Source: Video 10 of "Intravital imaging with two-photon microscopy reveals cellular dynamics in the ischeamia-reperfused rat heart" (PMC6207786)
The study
The authors hold the exposed left ventricle of living, anaesthetised, ventilated rats under a suction stabiliser and film the beating heart by two-photon microscopy, with and without temporary blockage of the left anterior descending coronary artery by an inflatable balloon.

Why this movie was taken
It shows heart tissue after ischaemia and reperfusion (I/R) in a transgenic Lewis rat expressing GFP ubiquitously. Green is GFP, present in cardiac myocytes and also in leukocytes; red is 70-kDa Texas Red-labelled dextran injected into the blood to show blood flow. Single merged view, acquired at 15 frames/s, playback stated as real time. The printed scale bar is 25 µm (the supplement's legend says 100 µm). The I/R duration is unclear: the figure legend gives 5 min of ischaemia, imaged 15 min after reperfusion; the main text says 15 min and the supplement says a prolonged protocol.

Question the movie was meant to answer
After I/R, how are the red dextran and the GFP signal distributed between vessels and muscle, and what moves within the tissue and vessels?

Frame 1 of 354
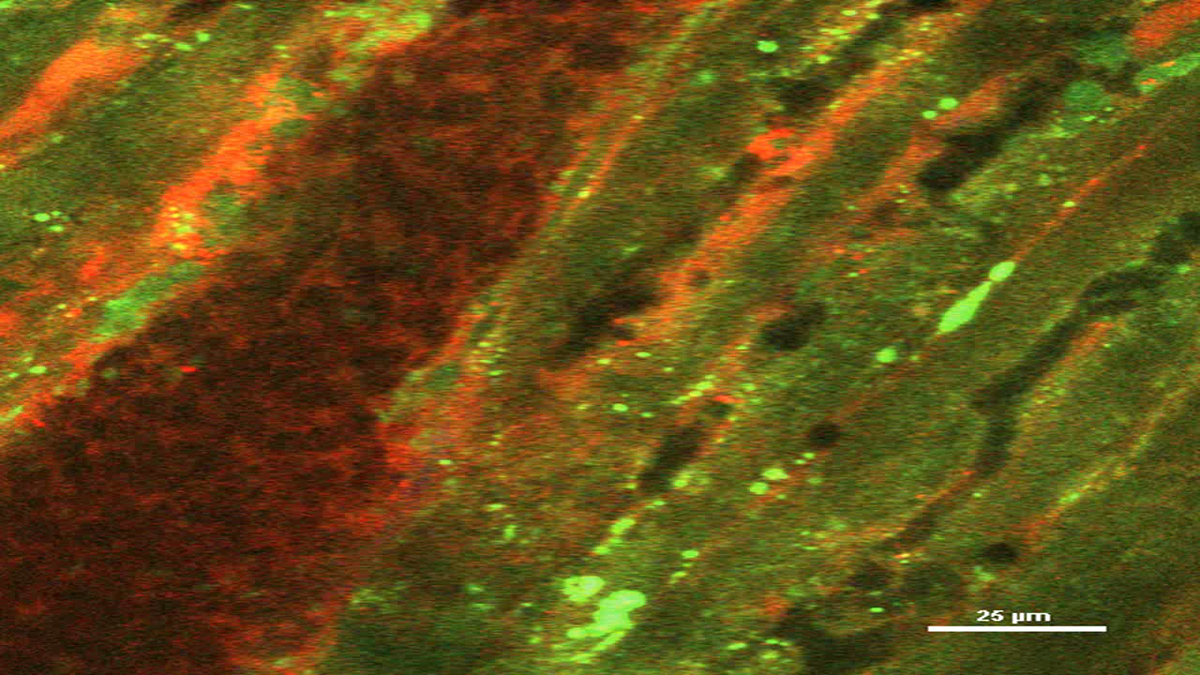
This is the outer wall of a living rat's left ventricle after its coronary artery was blocked and reopened. Myocytes, marked by ubiquitous GFP, lie in parallel strips very roughly 15-20 µm wide, which fits the printed 25 µm bar better than the 100 µm legend. The display seems stretched about 1.8-fold sideways, since even the bar's lettering is broadened, so sizes here allow for that. Normally, capillaries run between such fibres and drain into venules, and intact endothelium holds most 70-kDa dextran in the plasma. Ischaemia-reperfusion can loosen that barrier, plug capillaries and recruit leukocytes, so the movie asks where dextran goes and what still moves.

A broad vessel, probably a venule or small vein, crosses between the fibres. Its lumen holds dim, mottled dextran, as expected where unlabelled red cells displace plasma. Dextran is brighter along the vessel's borders and in streaks between myocytes, which suggests that it has leaked into perivascular and interstitial space, although some streaks may be perfused capillaries. Dark elongated gaps between fibres could be capillaries packed with red cells or lacking plasma flow, but one frame cannot show this. GFP-positive bodies along the vessel margin may be leukocytes or wall cells. The small bright granules among the myocytes are too small to be whole cells and may be debris or autofluorescent inclusions. Flow and adhesion remain to be tested by motion.

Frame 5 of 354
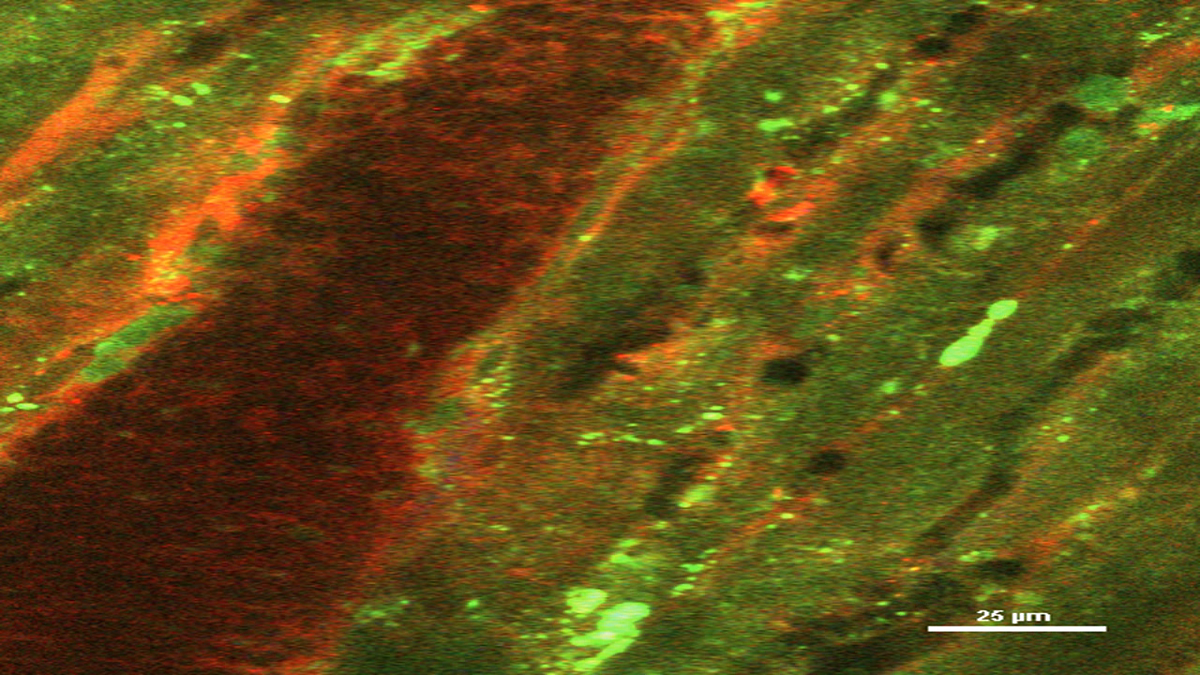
The heart beats, and blood surges through the broad vessel with it, so this venule or vein was reperfused. In the next new image the muscle is thrown more than 10 µm while that single image is being scanned, which fits a contraction. In the same image the lumen changes from mottling, in which individual dark red cells can almost be made out, to long streaks in its lower part, followed by fine lines across most of the lumen. Red cells that move during the line-by-line scan are distorted this way, so flow sped up as the muscle contracted. That fits other work, in which coronary venous outflow is high in systole (PMC11554812). The streaks' slant mixes scan and flow, so it gives no reliable direction.

The contraction also carries the muscle through the focal plane. The fading dextran band between two myocytes and the newly visible granules therefore need not mean clearance or cell arrival. The elongated GFP-positive bodies at the venule wall move only with the muscle while blood passes, which fits wall cells or firmly adherent leukocytes. The dark gaps between fibres remain free of dextran and show no clear flow, but this interval is too short to call them plugged.

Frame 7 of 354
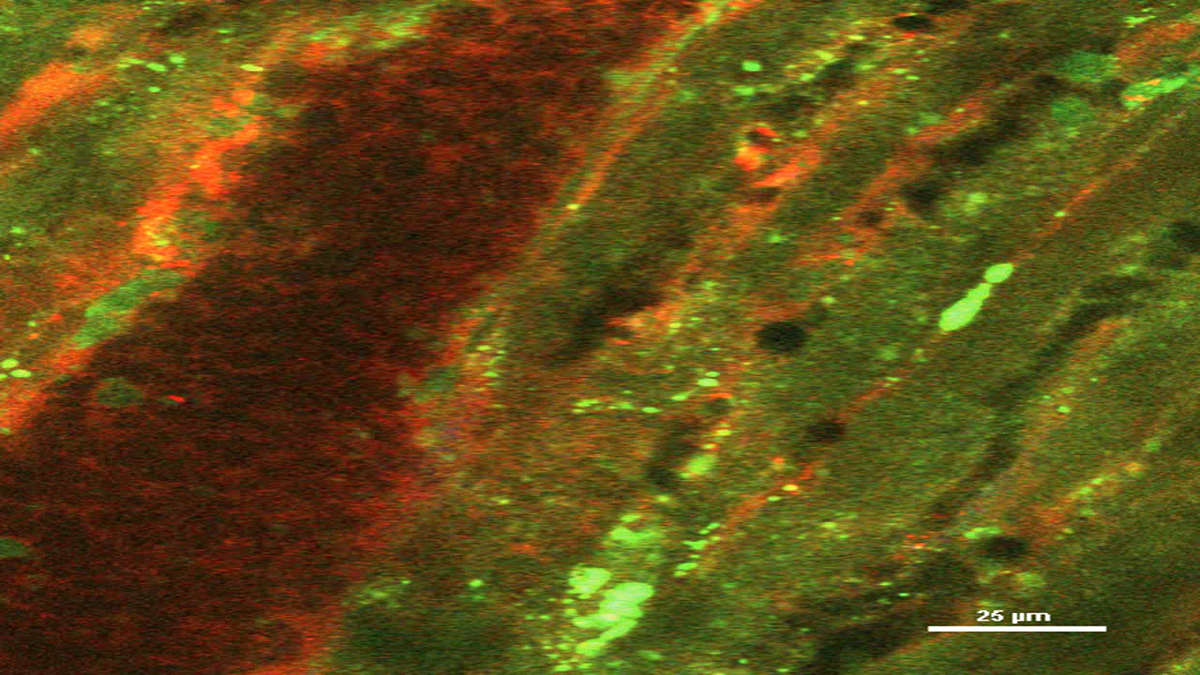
Leukocytes are probably now travelling in the reperfused venule. Within about 0.13 s, a rounded, dimly GFP-positive body roughly 7 µm long has appeared in the lumen just inside the wall, and a second lies farther along the same side. Their size and GFP fit white cells, which in inflamed venules are often pushed toward the wall, where they can roll or stick. The nearer one is rounded rather than drawn into a streak, so it was moving slowly relative to the scan. It could be rolling, drifting or newly brought into focus; only its next positions can tell. The small, intense dextran-channel fleck beside it is unidentified.

The fine lines in the blood have given way to mottling with dark, red-cell-sized patches, which suggests that flow slowed as the muscle relaxed from the beat and supports pulsatile perfusion. The elongated GFP-positive wall bodies move only with the recoiling muscle, and the surrounding dextran keeps its pattern, so no new leakage is evident.

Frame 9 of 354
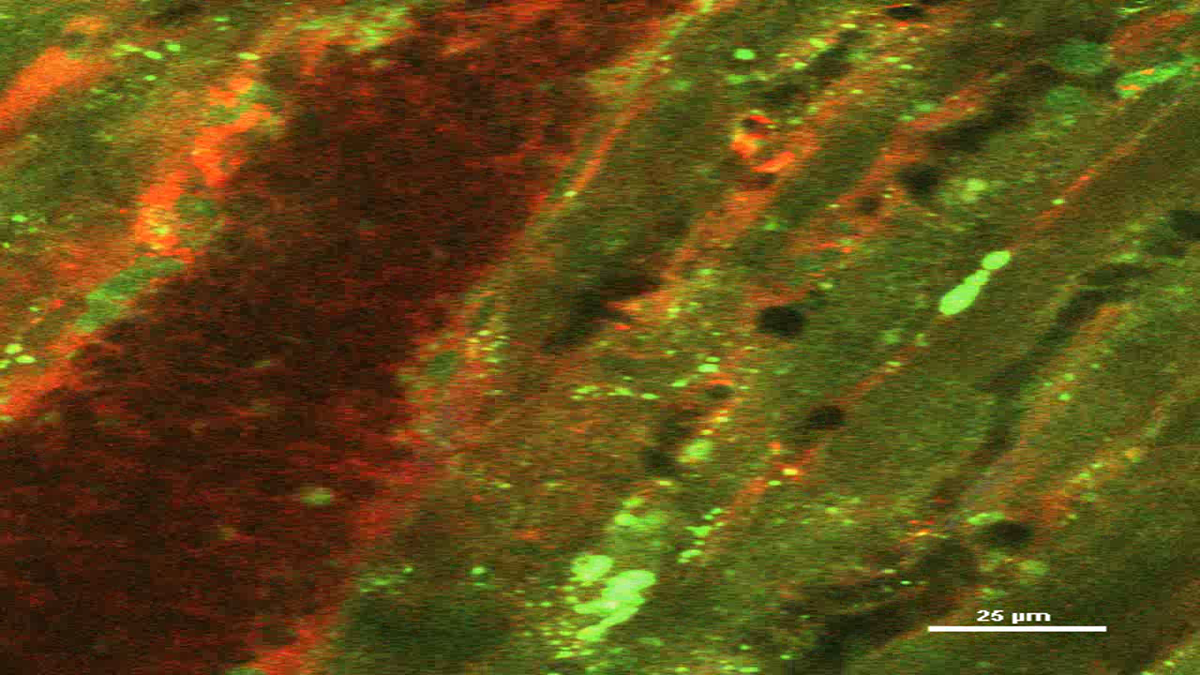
Leukocytes are passing through the reperfused venule rather than settling on its wall. Both rounded GFP-positive bodies beside the wall have gone within about 0.13 s, while the elongated wall bodies close by remain. In other inflamed venules, rolling cells usually move at tens of µm per second, so a roller would have shifted only a few micrometres and probably still be in view. This weakens the rolling suggestion in the last note and argues against firm adhesion. Flow probably carried the two cells away, although they could have left the focal plane.

A smaller GFP-positive body, about 4 µm across, now lies farther into the lumen, with a fainter one nearby. They are probably other cells, because reaching there would have required the earlier ones to cross the stream. They could be leukocytes partly in focus or clumps of GFP-expressing platelets.

The muscle shifts by about 3.5 µm as it settles after the beat. The perivascular dextran and the dark gaps between myocytes otherwise keep their pattern, so nothing here indicates new leakage or a gap refilling with plasma.

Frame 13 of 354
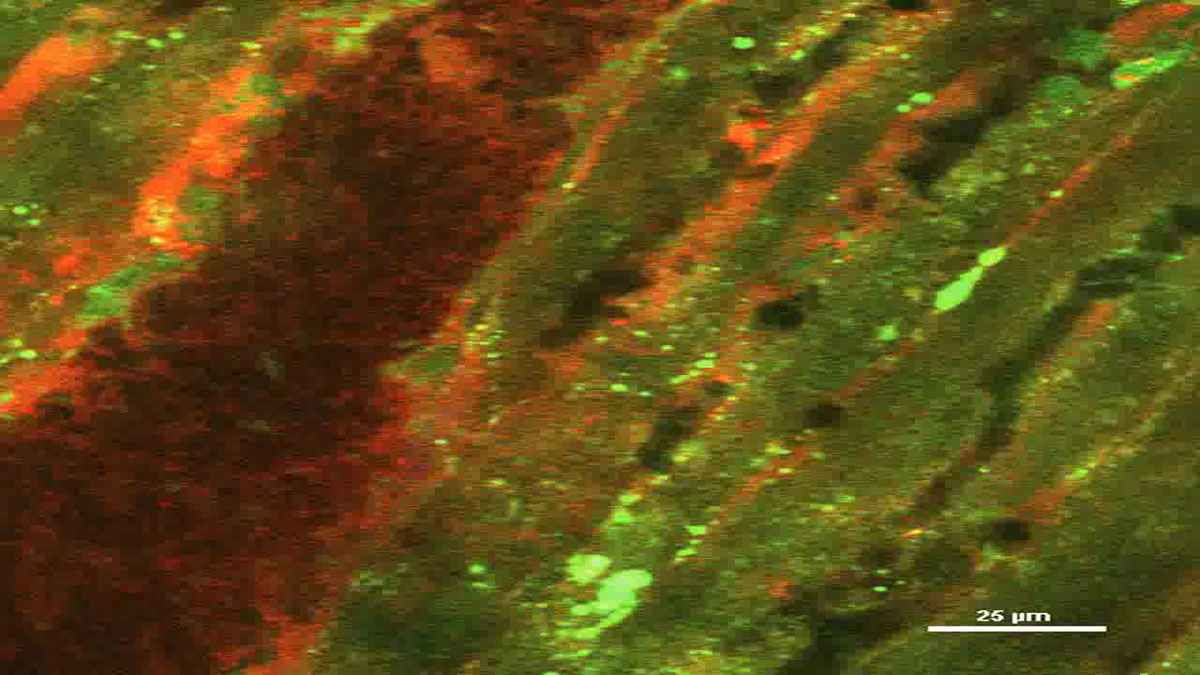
Blood keeps carrying cells through the reperfused venule: the small GFP-positive body well inside the lumen was gone by the next new image, about 0.13 s later, with no identifiable counterpart nearby. That favours a free-flowing cell, although loss of focus remains possible. The elongated wall bodies are still in place.

The resting muscle then drifts a slightly different plane into focus. Granules vanish and appear, and the dextran band between two myocytes becomes broader and more continuous, so this is not evidence of sudden leakage. The dextran-rich patch in the upper lumen holds its place while blood passes, so it is probably wall or perivascular tissue entering the plane.

The same shift joins separate dark spots between myocytes into a longer channel. That shape supports capillaries lacking labelled plasma, but empty clefts remain possible. A GFP-positive body about 3 µm across also appears along a thin dextran streak and stays there; it could be part of a cell in a capillary.

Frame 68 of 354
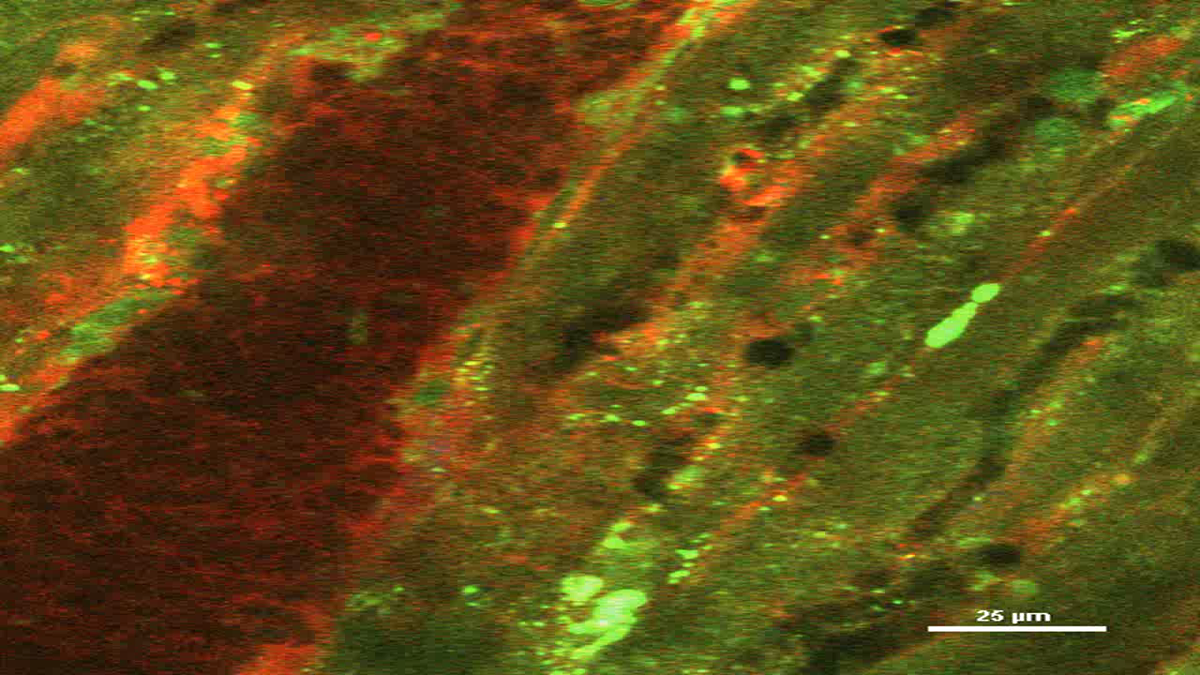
The heart keeps beating, and the reperfused venule surges once per beat about 3.7 s later. A sharp twitch throws the muscle about every 0.8 s of playback, and blood streaks with each of the five twitches in this interval, clearly in the last and faintly in the others. A slower, smoother sway of about 1.4 s, probably ventilation, is superimposed without driving the surges. A 0.8 s beat is slow for a rat, but only about seven new images appear per second against the 15 reportedly acquired. Playback may therefore run at about half speed, making the beat nearer 0.4 s.

Between surges, red cells nearly stop and twice slip back a few micrometres relative to both walls, so outflow is strongly phasic. A rounded GFP-positive body appeared in the upper lumen and was gone in the next new image, with a smaller, fainter one now farther along. The two cannot be matched, but quick turnover favours flowing leukocytes.

Elongated wall bodies persist, as does a two-lobed GFP-positive body about 22 µm long and 5 µm wide, in line with a thin dextran streak. It could be leukocytes lodged in a capillary or a resident cell. Dark channels remain dextran-free through these beats, which strengthens the case for capillaries without plasma flow, although clefts remain possible. Perivascular dextran shows no net spread.

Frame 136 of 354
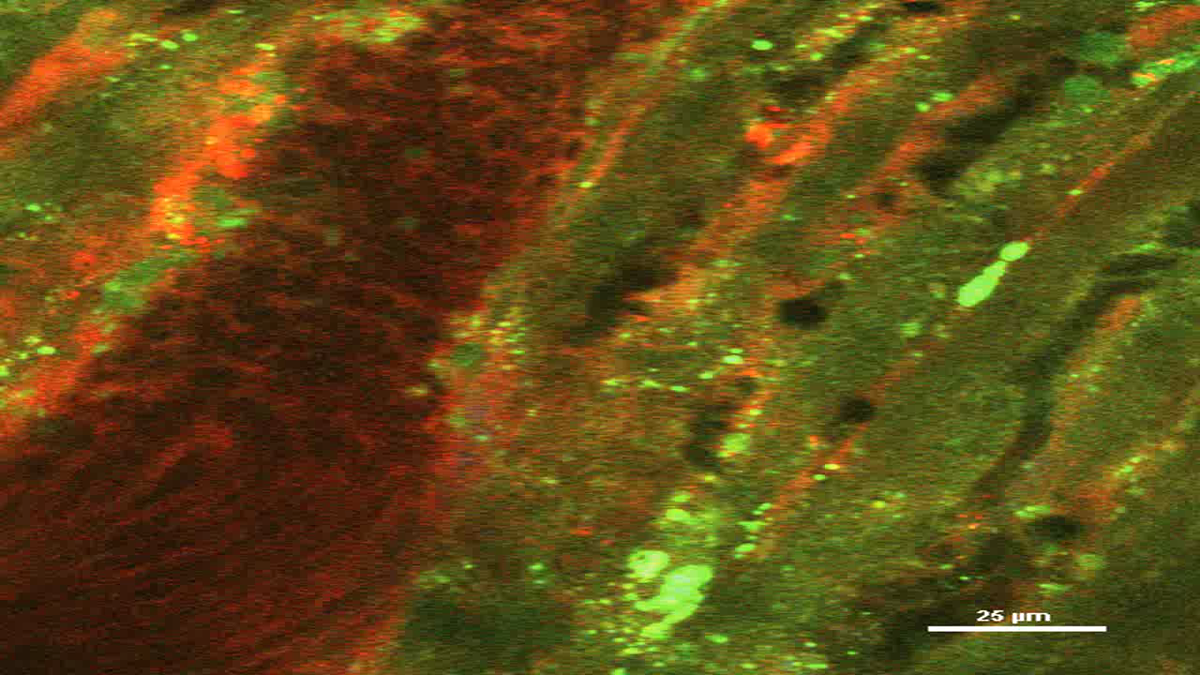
The venule still pulses with every heartbeat about 4.5 s later, with no net change in the surrounding tissue. Blood streaks in each of the six beats, at the moment the muscle twitches, whatever the phase of the slower ventilation-like sway. Contraction squeezing blood out of the wall would produce this. Just before the latest surge, the red-cell column slipped back about 2-5 µm relative to the walls, so venous outflow pauses and briefly reverses between some squeezes. During the previous surge, a GFP-positive body in the upper lumen was drawn into a streak roughly 30 µm long, parallel to the stretched blood, and was soon gone. That is good evidence for a leukocyte carried in the stream.

By contrast, an oval GFP-positive body roughly 5 by 10 µm stays at the venule border, beside an elongated wall body. It could be a firmly adherent leukocyte or a resident wall cell. The two-lobed body is also unchanged, so it is lodged or resident. The dark channels still admit no visible dextran despite flow next door, consistent with persistent capillary no-reflow, though not proof. Perivascular dextran shows no net spread, so any leak probably largely preceded filming.

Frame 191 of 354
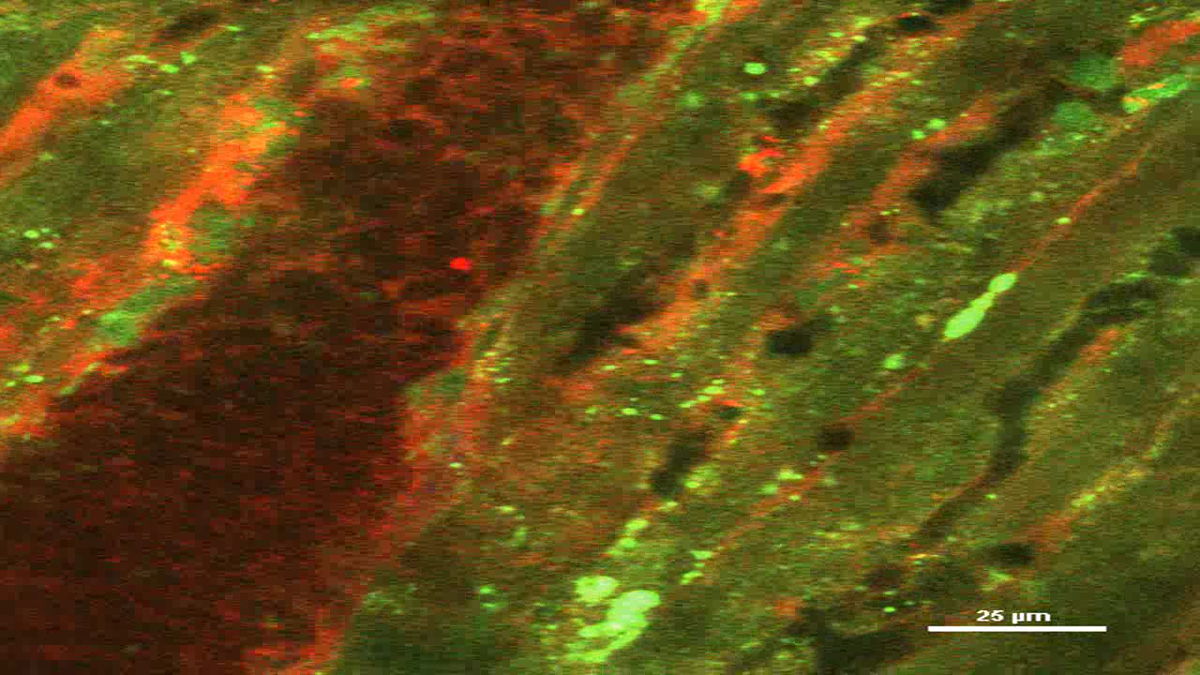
Blood in the reperfused venule now shows a traceable direction. An intense dextran-channel particle, about 3 µm across and at first beside a second one, appears to move along the outer stream toward the vessel's apparently wider end. It covers about 55 µm net in 0.7 s of playback, about 85 µm/s after allowing for tissue shift, and seems to step back about 10 µm just after a contraction before going on. If it is one particle throughout, flow is to-and-fro with net travel toward the widening lumen, which supports venous drainage. The particle is too small for a whole leukocyte and could be a platelet, a small aggregate or clumped dextran.

Between surges flow is thus slow enough that the abrupt losses of GFP-positive cells in earlier notes may owe something to focus changes or to the surge itself. Blood still streaks with every twitch of the muscle.

After about 3.7 s, the wall bodies and the two-lobed body remain, perivascular dextran shows no net spread, and dark channels stay unfilled. A small round void, about 4 µm across, comes and goes at one fixed place in a dextran band as the muscle moves. It is therefore a stationary unlabelled structure, such as a lodged cell, rather than a passing red cell.

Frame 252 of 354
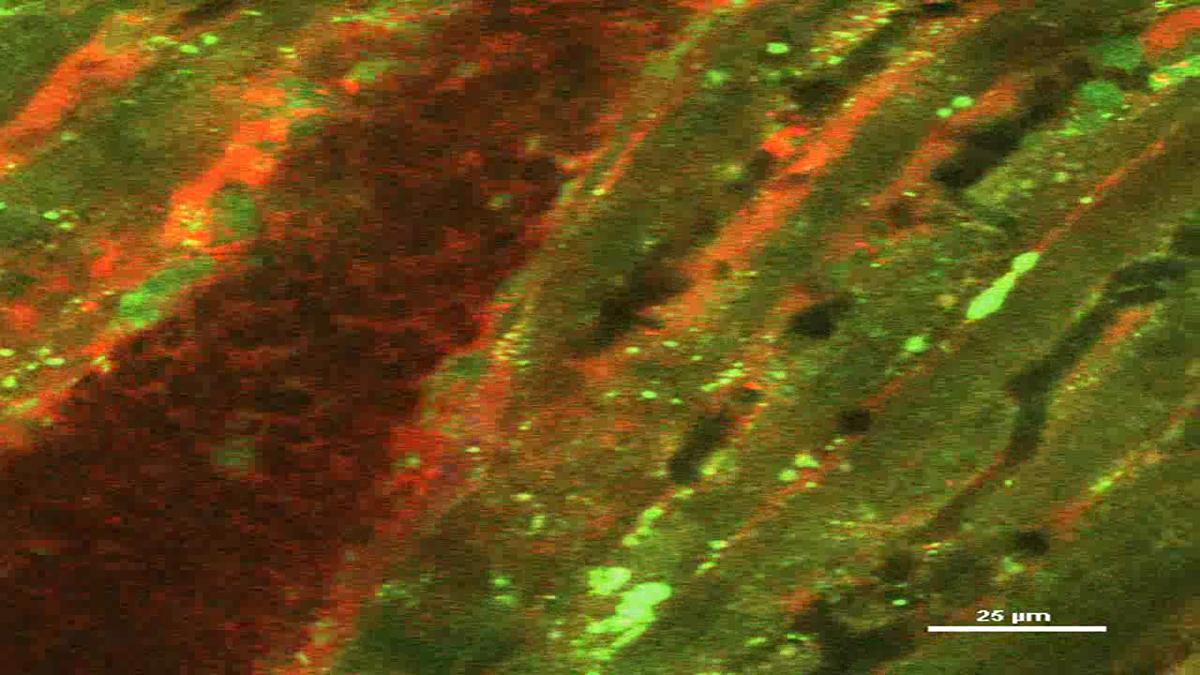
Venous outflow alternates between forward surges and brief pauses, and twice in this 4 s it slips backward. First, red cells and the dextran-bright particle step back together by about 2-5 µm relative to the walls, and red cells do so again before a later contraction. After the first reversal, a similar particle runs about 70 µm toward the wider end in 0.4 s of playback, about 170 µm/s, so net flow is in the drainage direction. Blood streaks with each of the five heartbeats. In one, a leukocyte-sized GFP-positive body is stretched to roughly 20 µm along the stream, so the surge is much faster than the flow between beats.

A rounded, dim GFP-positive body about 6 µm across now lies well inside the lumen. A similar body in the preceding image lay roughly 10 µm back after allowing for tissue shift, so if they are the same cell, a leukocyte is drifting toward the wider end at about 70 µm/s after the surge.

The small void in the dextran band disappears, returns to the same place, and is hidden again, so focus rather than red-cell passage explains it. The wall bodies and two-lobed body remain, and perivascular dextran shows no net spread. The dark channels stay unfilled, consistent with patchy no-reflow beside a flowing venule.

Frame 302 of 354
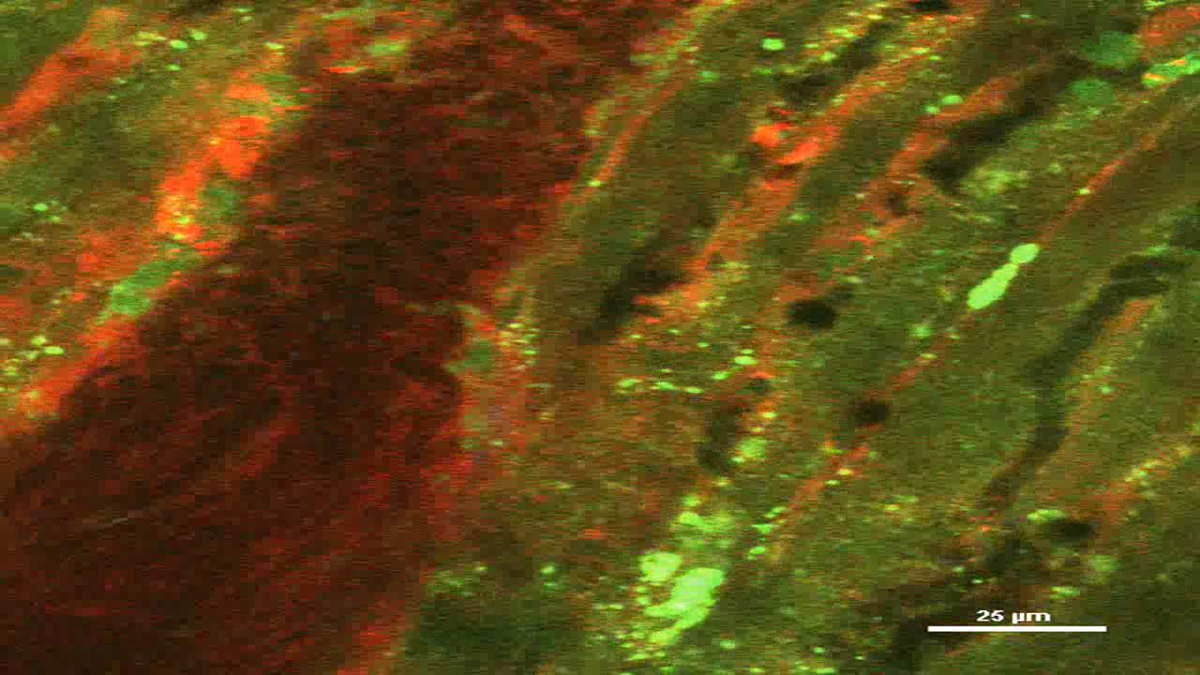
The reperfused venule keeps surging with every heartbeat over the next 3.3 s. The blood stretches into streaks five times, each as the muscle twitches, and the image at this moment catches the latest surge. Streaked and mottled stretches share one image because flow changes speed while that image is being scanned. Between surges the red cells can almost stop: in one pair of images they shift by about 1 µm or less relative to the walls.

The mid-lumen leukocyte slowed, moving only about 4 µm farther toward the wider end before the next surge, and is now gone, probably carried off. A thin, pale streak about 12 µm long may be another carried cell.

The oval GFP-positive body at the venule border has kept its place beside the elongated wall body for about 11 s of playback. That excludes ordinary rolling, but in one study of injured mouse hearts cells counted as adherent only if static for more than 30 s (PMC6803816), so it may equally be a resident cell.

The two-lobed body persists, dark channels remain without dextran, and perivascular dextran shows no net spread.

